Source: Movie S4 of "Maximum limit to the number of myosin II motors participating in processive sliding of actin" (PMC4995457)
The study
The authors use the in vitro motility assay, in which purified chicken skeletal actin filaments lie on a nitrocellulose-coated coverslip carrying heavy meromyosin (HMM, a motor fragment of myosin II). They vary HMM density and ATP concentration and measure the length and movement of the filaments.

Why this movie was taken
It is the low-ATP example, with HMM applied at 100 µg/ml and 0.025 mM ATP, at 30 °C. There are no cells. The only label is TRITC-phalloidin on actin, shown as bright signal on a dark grey background; HMM is not visible. Single panel, widefield fluorescence, 60X objective. Per the methods, slides were incubated for five minutes after adding ATP before recording. The legend gives 20 frames per second; the methods mention added delays between frames for low-ATP recordings, so the real frame interval is uncertain. The file has 50 frames. No scale bar or clock is visible in the frames supplied.

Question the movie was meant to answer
What do the actin filaments look like, and how, if at all, do they move, at this ATP concentration?

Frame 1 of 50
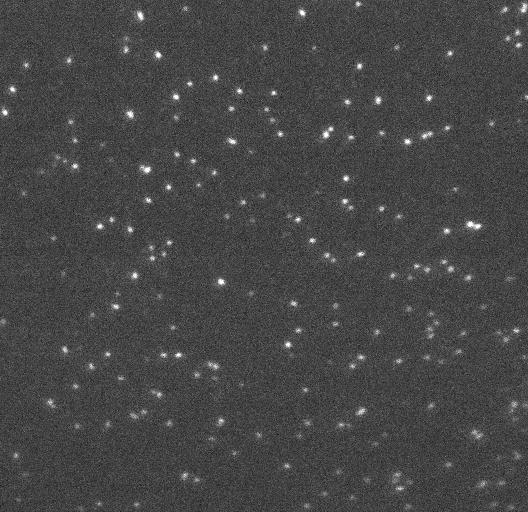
HMM motors fixed to the nitrocellulose surface bind actin filaments lying on them and, powered by ATP, push them along. Each head binds actin, makes its power stroke and releases ADP, then stays locked in rigor until a new ATP frees it. At 0.025 mM, ATP binding is slow enough to prolong that rigor state, so at any moment more heads should be holding the filament and resisting those still pulling. The experiment asks how actin fares under this mix of drive and drag. Phalloidin marks and stabilises the filaments, while the HMM is unseen.

After about five minutes in ATP, the actin is almost entirely in very short pieces: scattered compact spots, a few slightly elongated or paired, and none of the long, flexible filaments usual in this assay. Many pieces are probably near or below the resolution limit, so the brighter spots likely carry more actin, as longer fragments or close neighbours. Some spots lie in loose rows or clusters, which may be remnants of one severed filament, though chance could do this. Motors pulling against rigor-bound heads could have broken the filaments, but shearing during preparation would look the same here. One frame cannot show whether the fragments are gliding, held or jiggling.

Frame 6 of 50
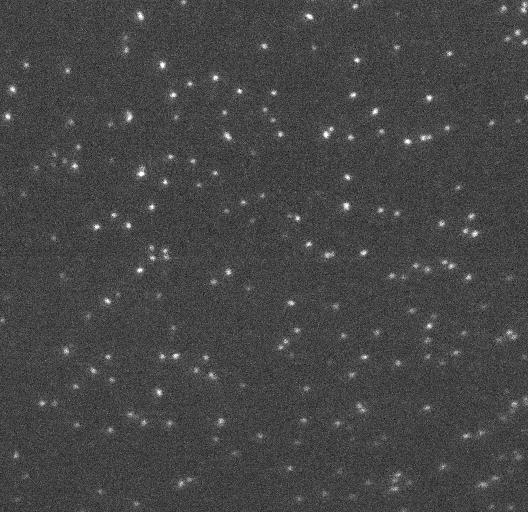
HMM motors are pushing many of the short actin pieces along while others stay put, which answers the question left open at the start. Moving pieces keep to a heading from frame to frame and shift about one to two spot-widths, so this looks like motor-driven gliding more than Brownian jiggling. Neighbours head different ways and others barely move, which rules out stage drift. The mixed directions fit fragments that landed with random polarity, each steered by its own orientation. The held pieces are probably pinned by rigor-bound or damaged heads, though the movie cannot tell these apart.

Several bright spots resolve into two or three dimmer ones that separate, one pair in nearly opposite directions. That could be severing, but elsewhere two spots converge into one brighter one, so overlapping fragments gliding past each other explain much of this. New breakage is not established. Without a reliable frame interval, speed cannot be stated.

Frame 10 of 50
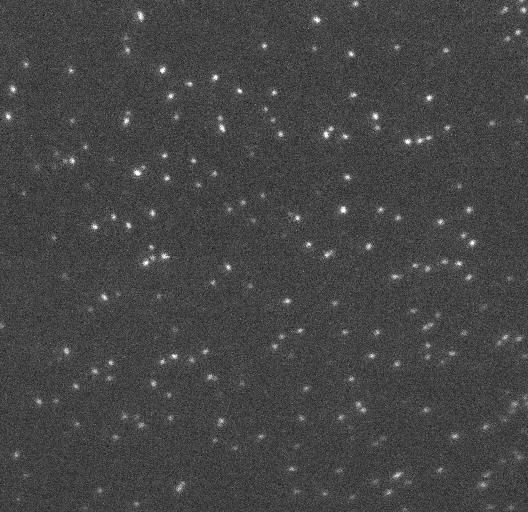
HMM is still moving some actin fragments while holding others, and a few now change from one state to the other. Movers advance in small steps, many ending one to two spot-widths on. Fragments between them, bright and faint alike, stay in place, so the amount of actin does not by itself decide which are held. In the upper right half, a fragment that was gliding at first has come to rest, while at left a bright one that had barely moved has started to glide. Holding is therefore not always permanent, which fits a few rigor heads that let go in time, though inactive heads could hold the rest; both are guesses.

Almost all fragments stay on the surface. Slow ATP-driven detachment probably helps here: a very short filament spans few heads, and long attachments reduce the chance that all let go together.

In the lower left, one bright spot becomes two dimmer ones that glide apart; two spots had closed up there before frame 6, so this is the end of a crossing and not clear breakage. Elsewhere, separate pieces close on each other, and one pair merges into a single elongated spot.

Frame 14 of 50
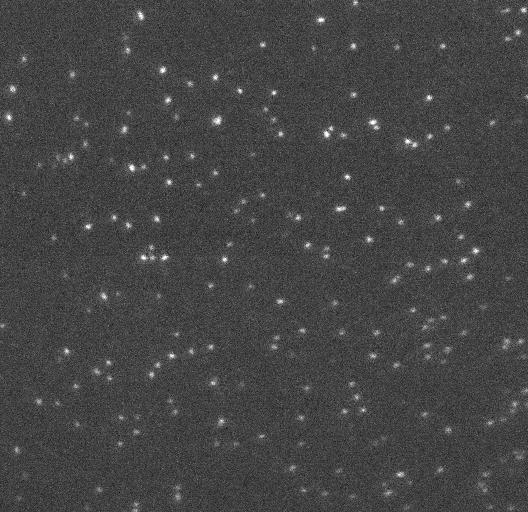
HMM drives the movers at paces spread over about twofold: among those clearly gliding, the middle half cover roughly 0.8 to 1.7 spot-widths in this interval, along straight or gently bending paths. Brightness hardly predicts pace, so fragment size matters little and drag probably varies locally. In other motility assays, low ATP makes sliding depend more on how fast heads detach (PMC8560993).

In the upper left half, a bright fragment and a fainter one, both gliding and approaching nearly head-on, meet and merge into a single bright spot. Nearby, another bright one glides away from its stationary faint partner. Lower down at left, a bright fragment glides up beside a held piece and stops there, while another slides onto the piece to their right, so that the fragments come to lie in a short row. Motors can thus deliver actin to a place where it is then arrested, which makes a purely fixed split into movers and held pieces unlikely.

Two spots in the upper left half appear abruptly, one faint and visible for several frames, the other only at the end, too far from neighbours to have glided there. They are probably fragments captured from solution, so the surface population is not entirely closed.

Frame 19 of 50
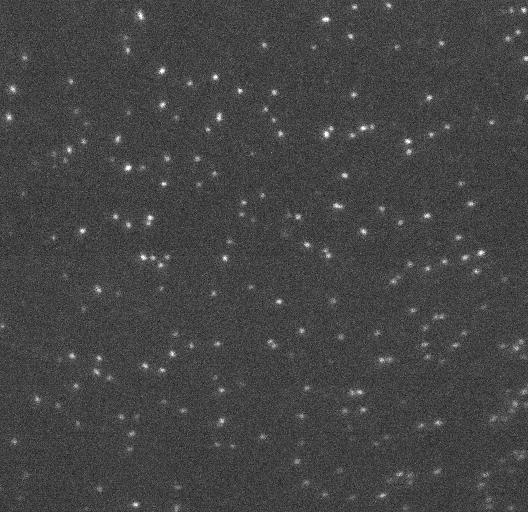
HMM carries actin fragments across one another, and the head-on meeting in the upper left half now finishes. The merged spot gives off a dimmer piece that keeps gliding along the course the fainter fragment had before they met, while the brighter one moves on the other way. Two fragments seen before and after contact explain this without severing. The polarity rule agrees: HMM drives actin with its pointed end leading, so halves of one straight filament should share a heading.

Above the short row at left, a fragment that had been held at one spot turns into a smear, reappears more than two spot-widths away, shifts again and is gone by frame 18. It probably lost its motors and drifted off in solution, direct evidence that attachment can fail even at low ATP.

Low in the right half, two fragments approach from opposite sides until they lie side by side, as expected for opposite polarities under independent motors. Other spots leave a partner that stays put, including the right-hand end of the short row at left. Many bright and faint pieces remain held. At the top and right edges, new fragments glide into view, adding actin without breakage.

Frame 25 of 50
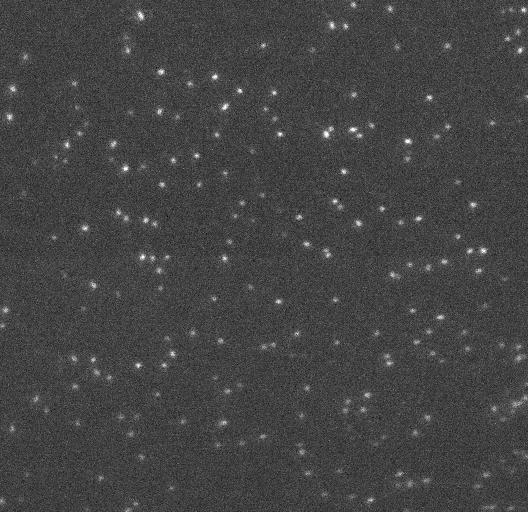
HMM motors are carrying actin fragments past one another without joining them, and another encounter plays out fully. In the lower right half, two neighbouring fragments close in, overlap for a couple of frames as a single brighter spot, then reappear as two dimmer ones. Seen only at its end, this would have looked like severing. It supports the overlap explanation, though it cannot exclude breakage elsewhere.

In the upper right half, a brighter fragment and a fainter one below it pass in opposite directions, lying briefly one above the other. Each keeps moving, so any contact between them is weak compared with the drive from the motors beneath.

Fragments also change state. In the upper left half a bright one that had glided for many frames stops at about frame 22, while two neighbours above the short row at left, held for many frames, begin to glide. The three fragments of the row stay put as a nearby one glides away and then slows almost to rest. Arrest is thus local and, for some pieces, reversible, as expected if a few long-bound heads hold a short filament until they release. A fragment gliding in at the left edge shows continued exchange with the surrounding surface.

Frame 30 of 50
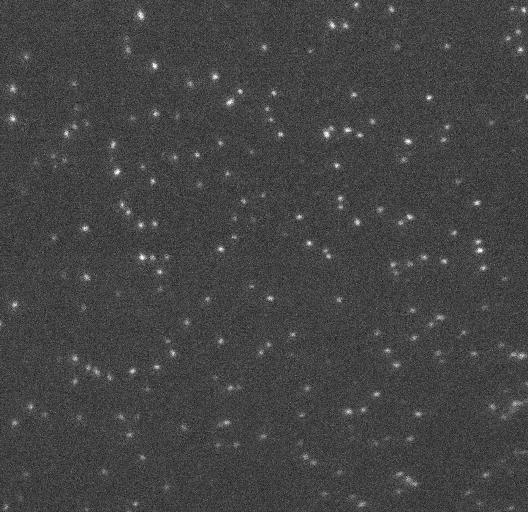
HMM continues to drive the mobile fragments without obvious slowing; many again cover about one to one and a half spot-widths, so any ATP depletion is too slight to show here. One fragment that entered at the left edge keeps gliding inward.

Two neighbours just above the short held row at left advance upward together, keeping their spacing. A shared heading is what I said severed halves should show, but such halves should follow one another along a common line. These travel largely side by side, so two similarly oriented fragments remain the simpler explanation. Just beside them, one of another pair glides away while its partner stays anchored.

In the lower right half, a fragment moves onto a neighbour and they remain one brighter spot for several frames. Their overlap, perhaps prolonged because one is held, could account for this without the filaments joining end to end. No change here requires breakage, so the fragments were probably shortened mostly before recording.

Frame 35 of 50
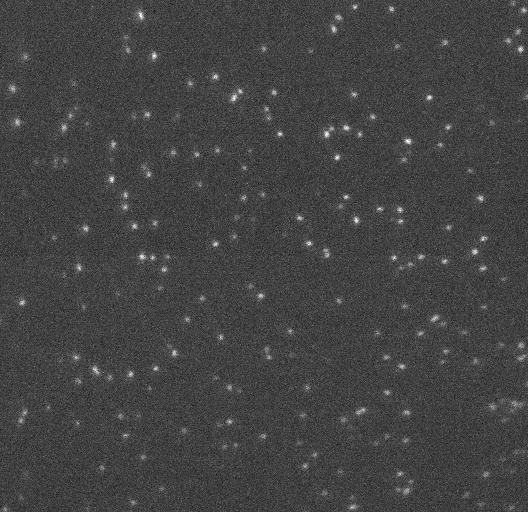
HMM keeps driving each mobile fragment along its own heading, at paces still spread over about twofold, and two earlier encounters now become clearer. The two neighbours above the held row at left do not share a heading, as I said before. Both advance, but their paths converge until one lies almost directly ahead of the other, so independent steering fits better than halves of one severed filament.

In the lower right half, a bright spot resolves into two dimmer fragments moving opposite ways, and one slides onto a neighbour to make an elongated spot. Actin overlapping this way is evidently not locked together, so again no breakage is needed.

Near the upper centre, a fragment that had barely moved is gone between one frame and the next, while a similar one appears about four spot-widths away, far beyond the usual gliding distance. It probably let go of its motors and rebound, though a separate loss and capture is possible. Low ATP should slow such detachment but evidently does not prevent it.

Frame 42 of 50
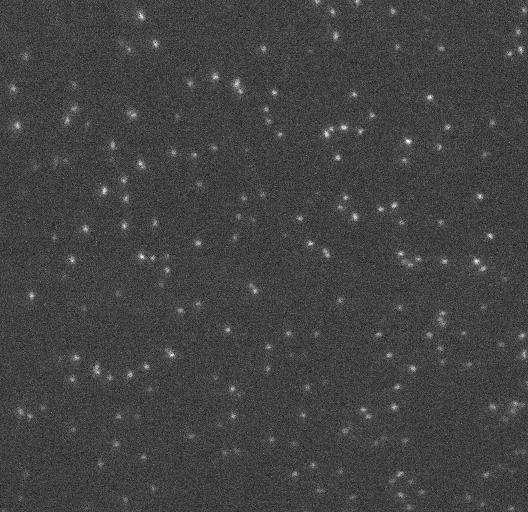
HMM is still moving actin at a pace that depends on local conditions. Of the two neighbours above the held row at left, the leading fragment advances about twice as far as the one behind, so their gap widens; the slower piece probably has more resisting heads beneath it. The row below stays mostly anchored.

Just above them, a brighter fragment slides onto a faint, nearly stationary one, and the two form a single bright spot that is slightly elongated by the end. At the lower left edge, two fragments overlap, then separate in a new arrangement. In the lower right half, the elongated spot resolves into two pieces. These encounters again fit overlap without joining or breakage.

The fragment near the upper centre that had just jumped shifts for two more frames and then disappears without a merger, as if it had only briefly and weakly rebound. Another appears abruptly just below mid-field. Detachment and capture probably continue at a low rate, so these short pieces are not permanently bound.

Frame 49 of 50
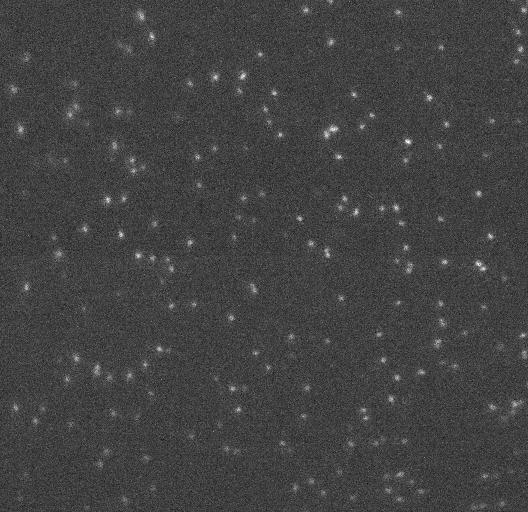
HMM motors finish several of the encounters already under way. In the upper left half, the brighter fragment that had slid onto a faint, held one glides off its far side, leaving the faint piece almost where it was. A mobile fragment below then closes in on the brighter one. Two other bright spots, one higher up and one low at left, likewise part into a moving brighter piece and a nearly stationary faint one. Releasing a held neighbour would look like this; severing is not needed, though it cannot be excluded.

In the upper right half, a fragment glides onto a stationary piece to make one brighter spot. One upper-left fragment stays nearly still, shifts abruptly, then vanishes, probably losing its last motors.

To the end, then, low ATP leaves short actin pieces gliding independently among anchored ones, with occasional detachment. Their shortening most likely preceded the recording, but its cause remains open here.

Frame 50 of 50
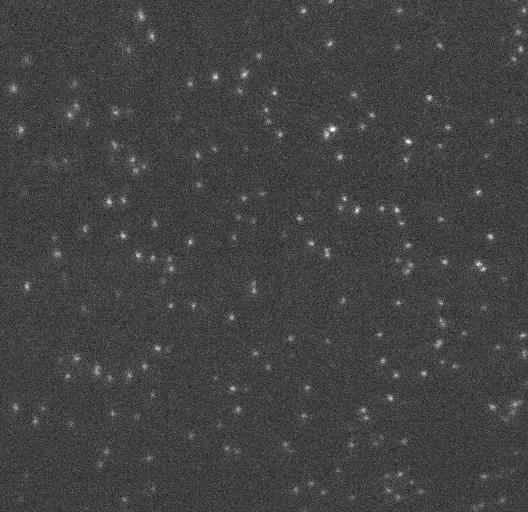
HMM shows no change of behaviour in this last single-frame step. Mobile actin fragments advance by up to about half a spot-width, in mixed directions, while others, including the left members of the short held row, stay in place. One step this small could not by itself separate gliding from jitter, but it matches the pace built up over earlier intervals.

In the upper left half, a brighter fragment draws further from a faint, stationary neighbour, while lower down another bright one narrows the gap to the piece beside it. An elongated spot right of centre resolves further into two; it had formed a few frames before as two separate fragments closed up, so overlap explains it better than breakage.

The movie therefore ends with short actin pieces still moving, so the remaining ATP supports continued cycling of the motors. Slow rigor release probably limits their pace, but without a higher-ATP comparison or a reliable frame interval, this movie cannot show that, nor what shortened the filaments.

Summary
HMM heads on the surface bind actin, make a power stroke and hold on in rigor until ATP releases them. Low ATP should lengthen that hold, so rigor heads resist those still pulling. At frame 1, about five minutes after ATP, the actin was already almost all short pieces, about 180 in the field. By frame 6 many were gliding in different directions while others stayed put. Movers mostly followed smooth paths, with paces spread about twofold and no slowing to frame 50, so ATP was not exhausted. Individual pieces stopped (about frames 6, 14, 22) or started (after frame 6 and at about 22), so the two sets exchange members. Fragments repeatedly met, overlapped and parted (followed fully from frame 1 to 19 and around 19 to 25, again at 35, 42, 49 and 50), so breakage was not needed to explain splitting spots, though it is not excluded. A few pieces appeared (12, 14, 40) or came loose and vanished (15 to 18, 35 to 38, 45 to 47), probably by capture and detachment. The 50 frames span about 2.5 s at the stated 20 frames per second, but longer if delays were added.

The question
At 0.025 mM ATP, actin appears as scattered short fragments, many near the resolution limit, with no long filaments (frame 1 onward). In each interval about a third glide a spot-width or more along individual headings, while about two fifths barely move, both bright and faint. Frames 1, 14, 25, 42 and 50 show this best: the farthest movers travel well over ten spot-widths while fixed neighbours keep their positions, which rules out drift and makes jiggling an unlikely cause. In the paper's 2 mM ATP movie at the same HMM density, the pieces are fewer (about 40) and mostly clear rods. Low ATP thus goes with short, numerous actin, but one movie of each condition cannot separate motor-driven breakage from better retention of short pieces. The movie answers what the actin looks like and whether it moves; true lengths and speed need a scale and a reliable frame interval.

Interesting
1. Some movers become held and some held pieces start to glide. A bright one in the upper left half stops at about frame 22 and stays to the end; two neighbours just above the short row start then after a long hold. Reversible arrest suits long-lived rigor better than only dead heads, which are known obstacles in this assay (PMC6494787). Fairly sure of the switching, not the cause. Test: vary ATP, and remove ATP-insensitive heads.

2. Anchored and moving pieces lie within a few spot-widths, at similar brightness, and brightness hardly predicts speed. Local differences in the heads beneath, rather than actin amount, may decide which are held. Fairly sure of the pattern, not the cause. Test: label HMM, and see whether new fragments stop at the same places.

3. Short pieces sometimes come off despite slow ATP-driven release: one above the row smears, reappears displaced and is gone by frame 18. Perhaps few heads hold each one. Fairly sure for this piece; bleaching could explain faint losses, since held pieces dim by roughly 15 to 45% over the movie. Test: measure dwell time against length and HMM density, with two-colour actin to identify arrivals.

